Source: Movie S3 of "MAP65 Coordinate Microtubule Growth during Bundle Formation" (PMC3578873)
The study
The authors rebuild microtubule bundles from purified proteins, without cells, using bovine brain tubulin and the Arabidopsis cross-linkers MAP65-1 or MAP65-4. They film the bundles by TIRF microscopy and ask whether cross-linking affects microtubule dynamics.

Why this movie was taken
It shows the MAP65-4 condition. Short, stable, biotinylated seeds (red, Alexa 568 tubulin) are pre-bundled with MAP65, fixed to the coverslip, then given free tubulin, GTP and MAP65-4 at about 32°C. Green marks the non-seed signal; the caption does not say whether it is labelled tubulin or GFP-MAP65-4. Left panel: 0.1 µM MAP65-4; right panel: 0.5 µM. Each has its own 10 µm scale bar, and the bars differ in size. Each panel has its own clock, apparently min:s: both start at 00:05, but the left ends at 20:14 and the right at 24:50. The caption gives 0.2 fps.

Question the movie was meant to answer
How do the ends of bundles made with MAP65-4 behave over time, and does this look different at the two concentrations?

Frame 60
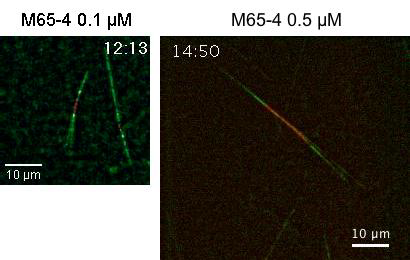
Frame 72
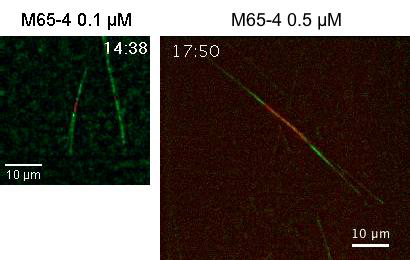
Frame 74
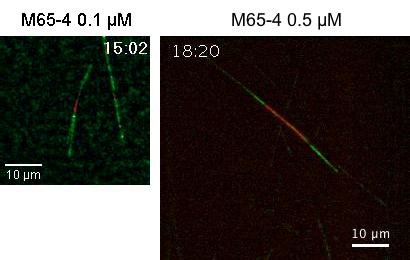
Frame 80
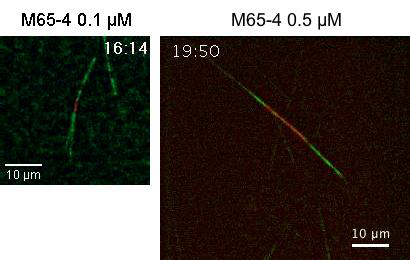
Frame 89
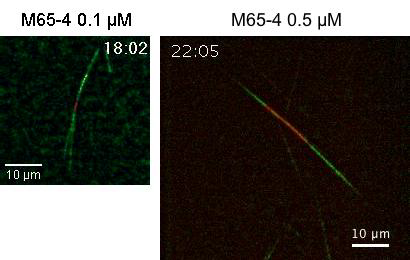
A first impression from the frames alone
The leader vanishes down to the front of the multi-strand stretch and no farther. Seen: at 18:20 a faint strand runs about 15 µm beyond a strong stretch that ends about 11 µm past the seed. By 18:35 almost all of the faint part is gone, while the strong stretch keeps its length and later grows. Inference: either the leader depolymerised or broke off and was stopped where a neighbour begins, which would be rescue at the cross-linked overlap, or it disappeared to its seed and its neighbours hide the loss. These outcomes separate true protection by cross-linking from survival by neighbours, the ambiguity the summary leaves open. The apparent loss rate (near 60 µm/min) is also fast enough to suggest breakage, detachment or lifting.

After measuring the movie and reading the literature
Long microtubule tips shrink back to bundle front
In one cross-linked bundle of microtubules, two filaments that had grown ahead of the rest disappeared within about a minute while the bundle behind them kept its length and went on growing, but the film cannot show whether they were stopped at the bundle front or shrank on, hidden among their neighbours.

What cannot be decided comes first. One event in one bundle does not show whether the leading microtubules were stopped at the bundle front or shrank past it. No filament is individually labelled, frames are 15 s apart, and the green label may be GFP-MAP65-4.

The sighting itself is real, with a correction: two leaders were lost, not one. The lower retreated to the front between 17:50 and 18:20. The upper still reached about 15 µm beyond the front at 18:20, was a stub of about 2 µm at 18:35, and was gone at 18:50. The outer edge of the strong stretch never shortened.

Depolymerisation is the likeliest cause. The lower leader's rate, about 19 µm/min, is ordinary for this paper; the upper's, at least 52 µm/min, exceeds its histogram (Fig S2C), so breakage or lifting stays possible. The stub favours shrinkage, and the apparent gap is a fixed dim band.

I ran the proposed intensity test. Near the seed the strong stretch lost roughly one strand's worth, more than any of 59-61 no-event steps, hinting that at least one leader went through. Several measurements go against that reading: the next bin did not fall, the bin just behind the front rose as the front arrived, the decline was gradual, and the test detects an injected strand-sized loss only about half the time. Among five losses in this arm, near-seed intensity clearly fell in two, did not in two, and gave conflicting signs in one.

Repetition is weaker than the kymographs suggest. In Movie S2, with MAP65-1, leaders appear by eye to collapse towards brighter followers, but all 10 tracked steps ended ahead of the tracker's bright front, whose threshold was unreliable. Without MAP65, in Movie S1, 7 of 15 tracked drops reached the seed. These counts do not give a clean contrast, and I withdraw my earlier 'mostly'.

The idea is already in print. Figure 4C draws both alternatives, stopping at the neighbour's end or continuing past it; Figures S2A, 5C and 1D show such saw-tooth losses; the fitted chance that a shrinking end removes a MAP65-4 bond is 0.7. PMC6616649 later suggests the same for PRC1. What remains is a single clear example, and a reminder that a bundle may keep its length without protecting the filament that shrank. This is a low-interest result.

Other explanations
1) Both leaders rescued at the cross-linked overlap: 25%, as above. For: paper's model (Fig 4C); an outer tip runs ahead of the bright tier afterwards; fall smaller than the 77-91 expected for two strands. Against: near-seed fall outside all no-event steps; the outer tip may be another follower. No filament identity is available.
2) Breakage, detachment or lifting of the upper leader: about 17%. For: speed. Against: stub at frame 75; dim band explains the frame-73 gap; no drifting fragment noticed (no search made). Minus ends average about 38-40 µm/min, so speed alone does not exclude shrinkage.
3) Display, focus or bleaching artefact: under 3%; seed and neighbours remain visible. Frame gain does vary, and seed intensity varies 105-151 across ten-frame blocks.
4) Green is GFP-MAP65-4, so brightness partly reports cross-linker: open, about 40%. Fig S2A is labelled GFP-MAP65-4. If so, an intensity step does not count microtubules. This affects the test, not the sighting.

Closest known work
PMC3578873 (source, opened): same behaviour, the same two alternatives in Fig 4C, and a fitted removal probability of 0.7 for MAP65-4. What is left: this single event and an inconclusive intensity test of masking.
PMC6616649 (opened, passages only): says PRC1 may inhibit shrinkage or promote rescue in bundles; no leader-to-front test in those passages.
PMC6200392, PMC6826280 (openings only): sliding/stalling and CLASP bundling; different questions. Ref 17 of the source, the earlier MAP65-4 study, was not found.

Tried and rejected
Fixed-threshold front tracking was pinned at 178 px by fixed bright and dim bands. First Movie S2 lines missed the bundles (redrawn). Frame-73 gap as breakage: dim band instead. Intensity step as decisive: about half sensitivity, and contradicted by neighbouring bins. Automatic fate counts in S1 and S2: did not give a clean contrast. My earlier statement that single filaments in S1 mostly shrink to the seed is withdrawn: 7 of 15. Red strand signal follows green and may be bleed-through or compression; not independent.

